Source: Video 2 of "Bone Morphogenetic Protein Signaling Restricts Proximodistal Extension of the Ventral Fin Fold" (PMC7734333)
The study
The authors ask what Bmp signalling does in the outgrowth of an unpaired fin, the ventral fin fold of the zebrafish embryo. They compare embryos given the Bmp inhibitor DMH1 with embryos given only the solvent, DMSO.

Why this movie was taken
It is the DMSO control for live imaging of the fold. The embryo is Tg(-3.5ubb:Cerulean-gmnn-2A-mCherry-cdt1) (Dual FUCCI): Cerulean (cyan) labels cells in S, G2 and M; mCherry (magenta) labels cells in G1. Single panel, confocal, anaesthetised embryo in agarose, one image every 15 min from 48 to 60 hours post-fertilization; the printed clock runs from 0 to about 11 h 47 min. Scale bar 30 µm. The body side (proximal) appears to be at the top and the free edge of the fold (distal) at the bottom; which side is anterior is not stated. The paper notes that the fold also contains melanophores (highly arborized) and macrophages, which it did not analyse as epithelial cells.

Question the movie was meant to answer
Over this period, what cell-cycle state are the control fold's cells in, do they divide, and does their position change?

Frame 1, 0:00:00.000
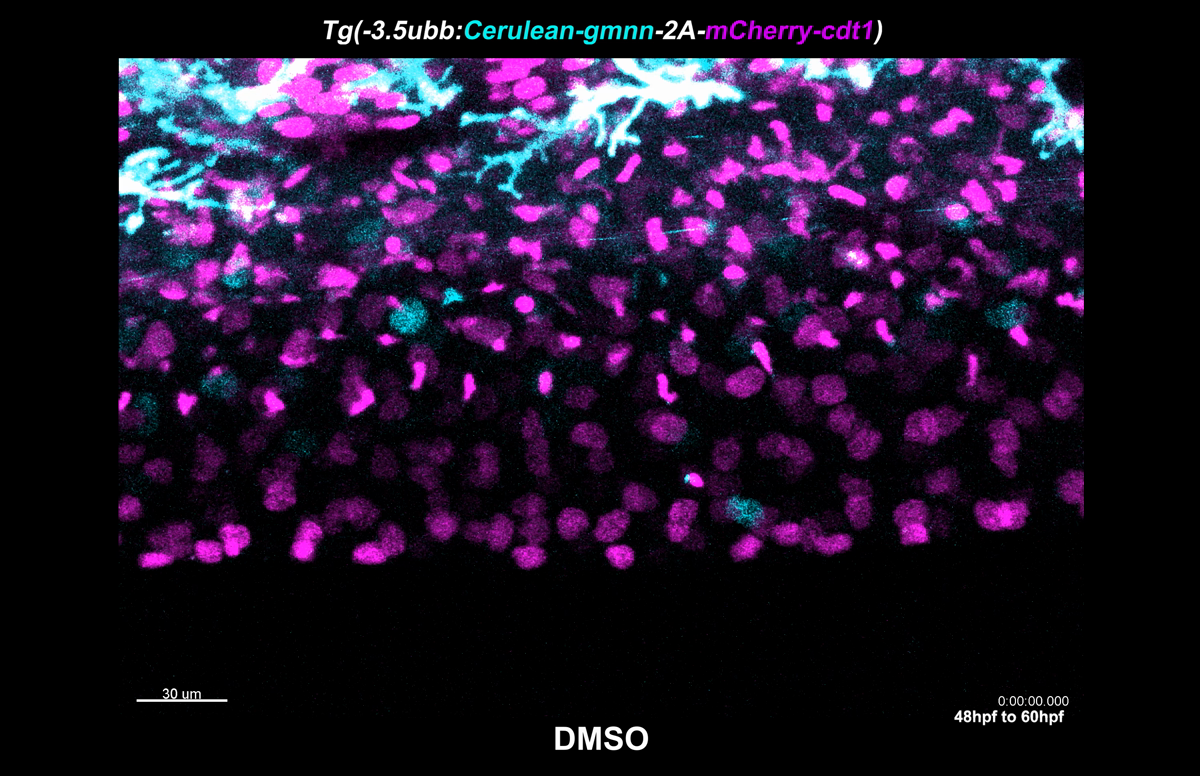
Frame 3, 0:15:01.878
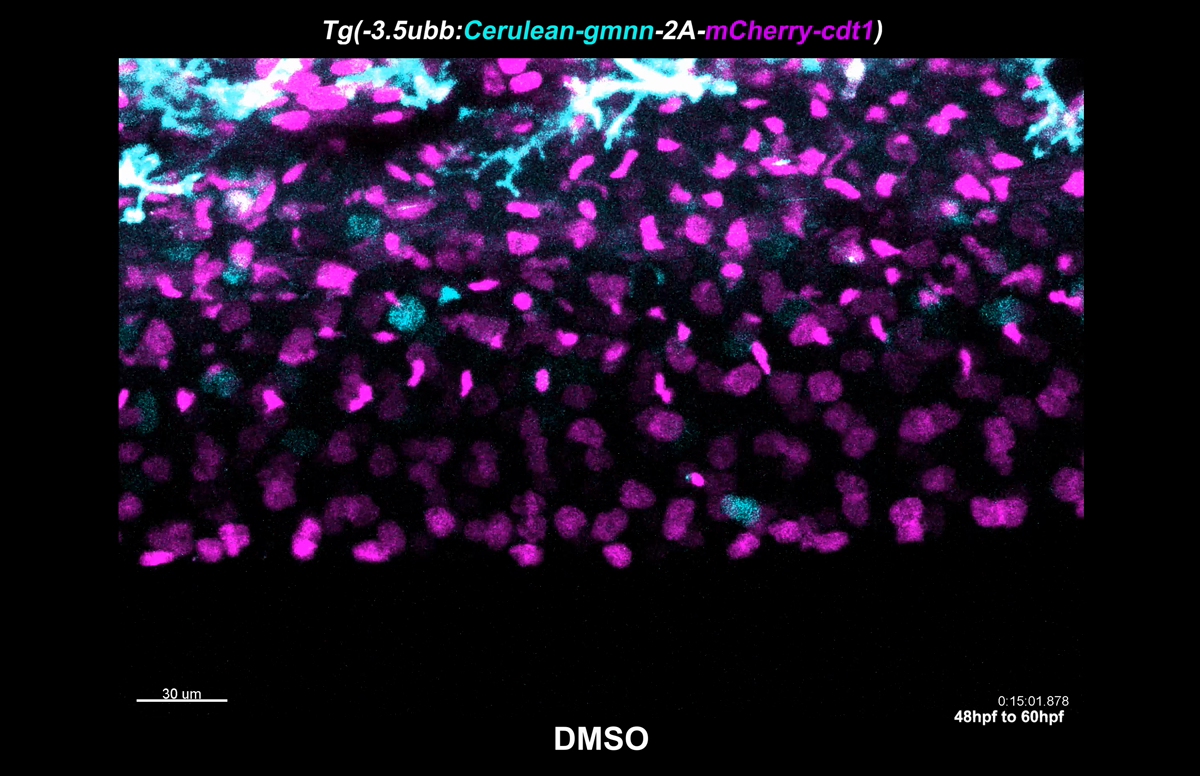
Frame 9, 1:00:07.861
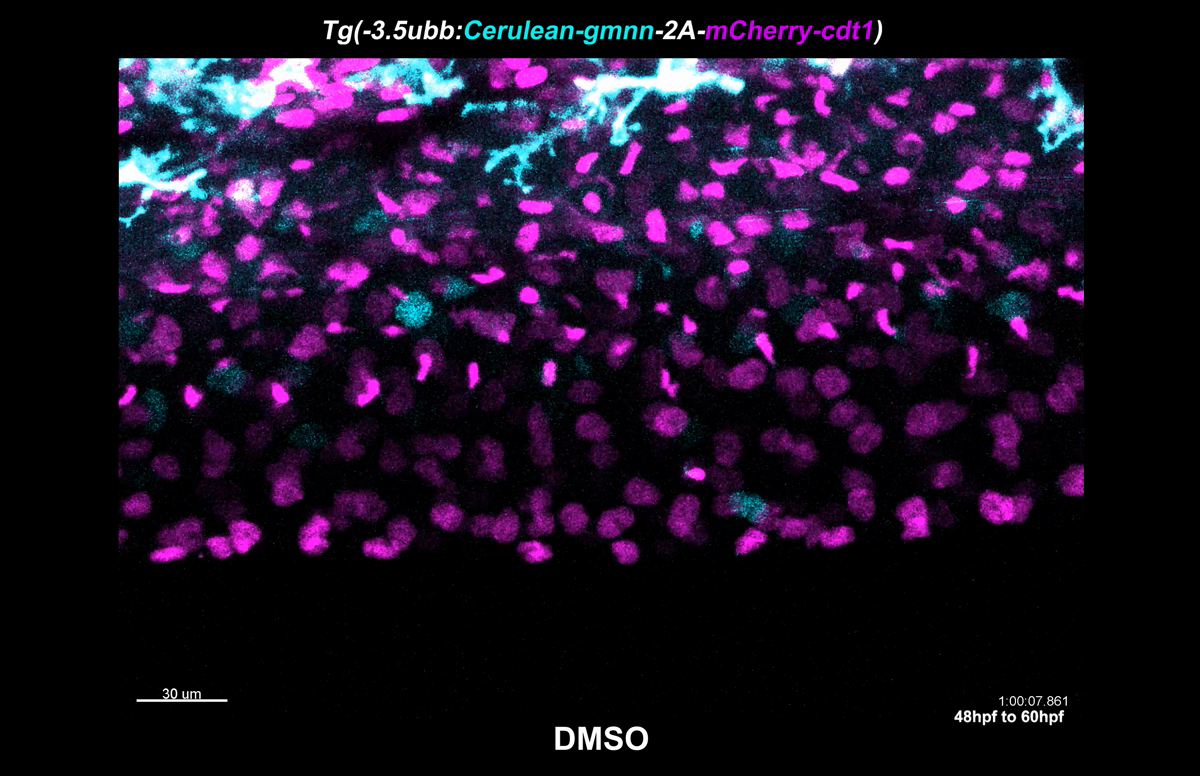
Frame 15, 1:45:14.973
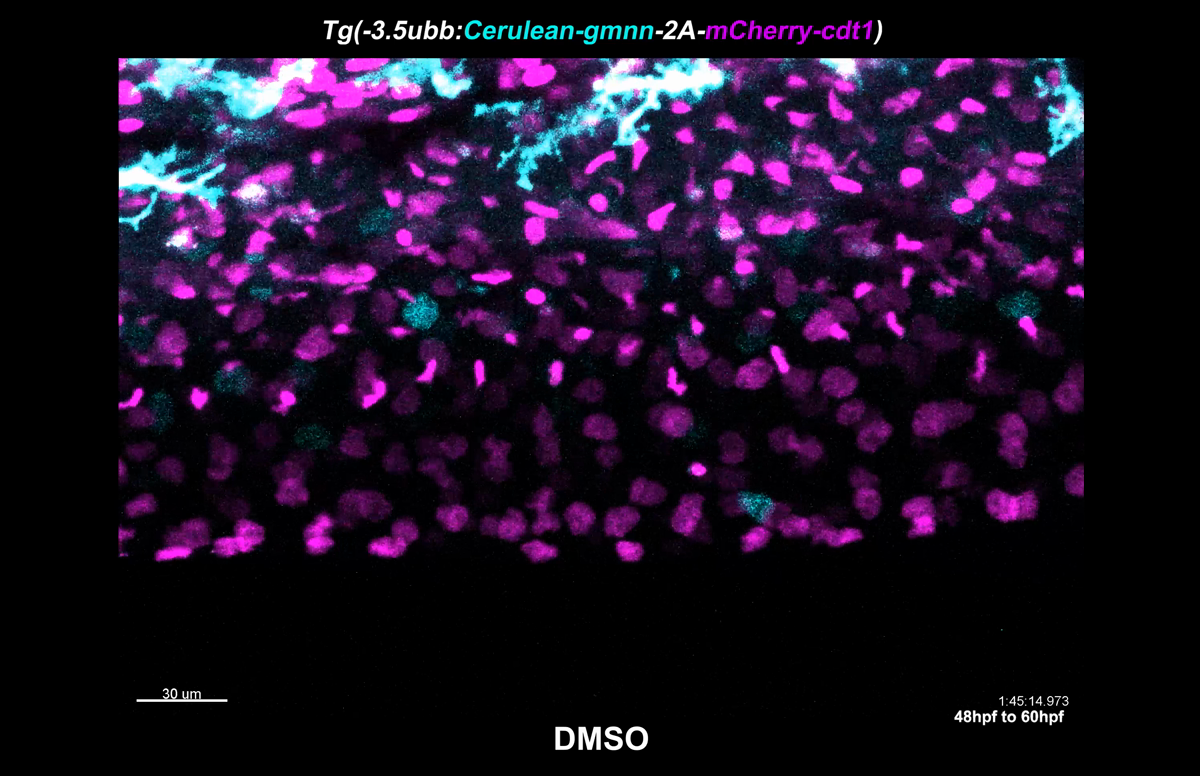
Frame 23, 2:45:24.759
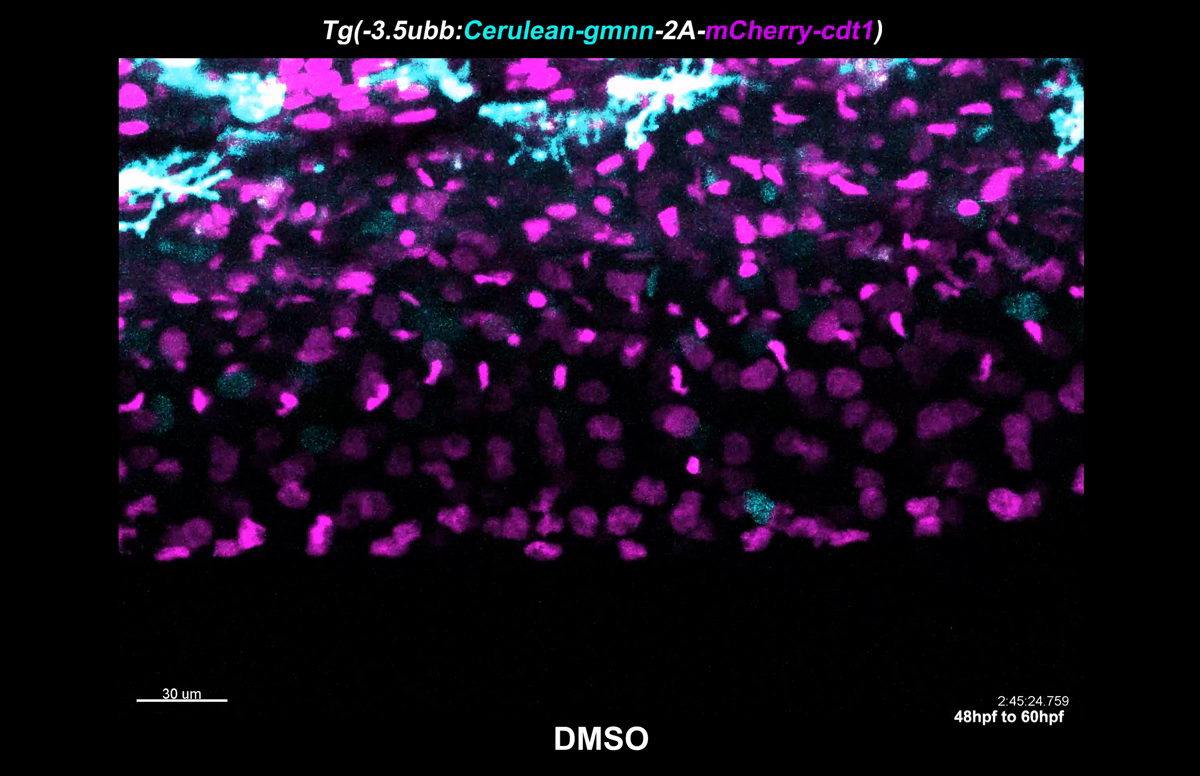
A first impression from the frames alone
Cells stay geminin-positive for 7 to nearly 12 hours, and some then divide normally. Seen: the marginal nucleus keeps compact Cerulean from 0:00 to 8:46 and a mid-fold nucleus from 0:00 to about 9:46; both then disperse and give pairs. Another holds it until about 7:00 before dispersing. Other round nuclei keep it to the end and brighten. Established: geminin marks S, G2 and M and cannot separate S from a G2 pause. Inference: late larval-type epidermis may hold cells in a long or reversible G2, ready to divide on demand. Light stress is the main alternative.

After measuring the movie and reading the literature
Fin-fold cells carry S/G2 marker for hours
In one filmed control zebrafish fin fold, 6 of 11 round nuclei that carried the "copying DNA or preparing to divide" marker at the start kept it for at least 7 hours and 3 of those then divided, but no test here separates a deliberate pause from slow cycling or a microscope effect.

The fin fold at two days is slowing its growth; what are its remaining cycling cells doing? The reporter makes nuclei cyan from S phase to mitosis. At mitosis the cyan spreads through the cell, then gathers in two daughters before it is destroyed.

What is missing comes first. Nothing here separates S from G2, measures DNA content, or compares with unimaged embryos. The cause of long cyan periods is therefore untested.

The observation itself is real in this one control embryo. Of 11 round nuclei already cyan at time zero, 6 stayed cyan for at least 7 hours. Three of the six then dispersed and gave daughters, after holding to 7:01, 8:46 and 9:46; three reached the end undivided. Of the other five, three divided within the first few hours and two faded unresolved. So waiting times are spread out, and the first reader's title fits about half the cells. The inhibitor movie repeats the persistence (16 automatic tracks over the whole recording), but I could not trace a hold of 7 hours followed by division there; the longest was about 6:30.

Are the undivided cells advancing or waiting? Their reporter roughly doubles while magenta fades, but in the last three hours it is flat or falling in 4 of 5. That speaks against steady progression and fits a pause, a light block, or bleaching matching synthesis. Slopes before division did not differ from those of undivided cells (P=0.42, n=5 and 5).

Mitosis is a second clock. Dispersal to daughters took a median of 60 minutes in seven control mitoses and 45 in eleven inhibitor-treated ones, at 15-minute sampling. From general knowledge this is slow; I found no matched reference. In the inhibitor movie mitoses lengthen with time (rho 0.66, P=0.027), resting on the two latest events. The control shows no such trend (P=0.68) and is slow from the first hour, so temperature or anaesthetic is as plausible as light. The fall in inhibitor-movie divisions, 11 then 3, is not significant (P=0.09). Blue light is known to prolong mitosis and reported to inhibit mitotic entry in human cells.

The paper plots cyan percentages, division counts, division angles and migration, but no residence times in what I read or saw; I did not view the supplementary figure images. Its control stills lose nearly all cyan nuclei, unlike this embryo.

Long G2 pauses are established elsewhere. I favour slow ordinary passage through S and G2 (about 60%), then a light block (20%), then a developmental G2 pause (15%). What is left as new is a set of lower limits from 11 nuclei in one embryo.

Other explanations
1. Imaging light as the main block to mitotic entry (about 20%). For: PMC10620154 cites 488-nm light inhibiting mitotic entry and causing G2 arrest, and shows longer mitosis late in a session; in DMH1 mitoses lengthen (rho 0.66, P=0.027, n=11) and bleaching occurs. Against: the DMH1 trend rests on the two latest events (75 and at least 90 min; the nine earlier are 30-60); DMSO has no trend (rho 0.19, P=0.68, n=7) although slower overall; DMSO cells still enter mitosis between 7:01 and 10:01; the fall in DMH1 divisions (11 then 3) is not significant (P=0.09) and could be development. 
2. Developmental long or reversible G2 (about 15%). For: late plateau in 4 of 5 undivided nuclei; 3 of 6 long holders divide. Against: geminin cannot show G2; no releasing cue seen; plateau also fits light block or bleaching balancing synthesis. 
3. Endoreplication or pre-differentiation block, for d, e, f only (about 5% with the rest). For: known in human epidermis. Against: no DNA content, plateau rather than cycling reporter. 
4. Overlapping nuclei mislinked. Against: b, c and the marginal nucleus followed image by image. The nucleus at (440,365) is ambiguous and excluded. 
5. Display or gain artefact. Against: compact nucleus, cloud, then pair; magenta falls while cyan rises.

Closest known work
Nearest for mechanism: PMC10620154 (opened). 488-nm light prolongs mitosis in human RPE1 cells, more for late entrants in 12 h; cites light inhibiting mitotic entry. Differs: human culture, with a light-dose control. 
Nearest for the long-G2 idea: PMC7505655 (opened). Drosophila tracheoblasts paused in G2 about 56 h then divide, with FUCCI and Chk1 tests; cites zebrafish G2 work (Nguyen 2017; Bouldin and Kimelman 2014) that I did not open. Differs: G2 demonstrated there. 
PMC7734333 (source, opened): same movie, counts and positions, no residence times. 
PMC3004957 (opened): human epidermal G2/M block to polyploidy; here 3 of 6 long holders divide. 
PMC6842169 (opened): killifish FUCCI, a G1-like block. PMC10958491 (opened): zebrafish skin fission without replication; here division follows a geminin-positive phase. 
Left as new: only the per-cell lower limits in this fold. Ten searches (17-19, 21-23, 27, 28, 32, 33; open-access titles and abstracts) found no such measurement.

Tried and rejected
Automatic linking in DMSO broke dim tracks (only 1 spans the movie); replaced by montages and fixed-position intensities. The dispersal detector also picked up fading daughters, migratory cells and debris; used only after eye checks. 'DMH1 mitoses stop after 6:45' rejected: a lower threshold found two more. 'Rising reporter shows cells still advancing', in my first version, narrowed after a check: it plateaus late in 4 of 5. 'Dividing cells rise, stalled cells do not' rejected as a test: P=0.42. A daughter staying Cerulean-positive after division dropped because a second nucleus lies beside it.

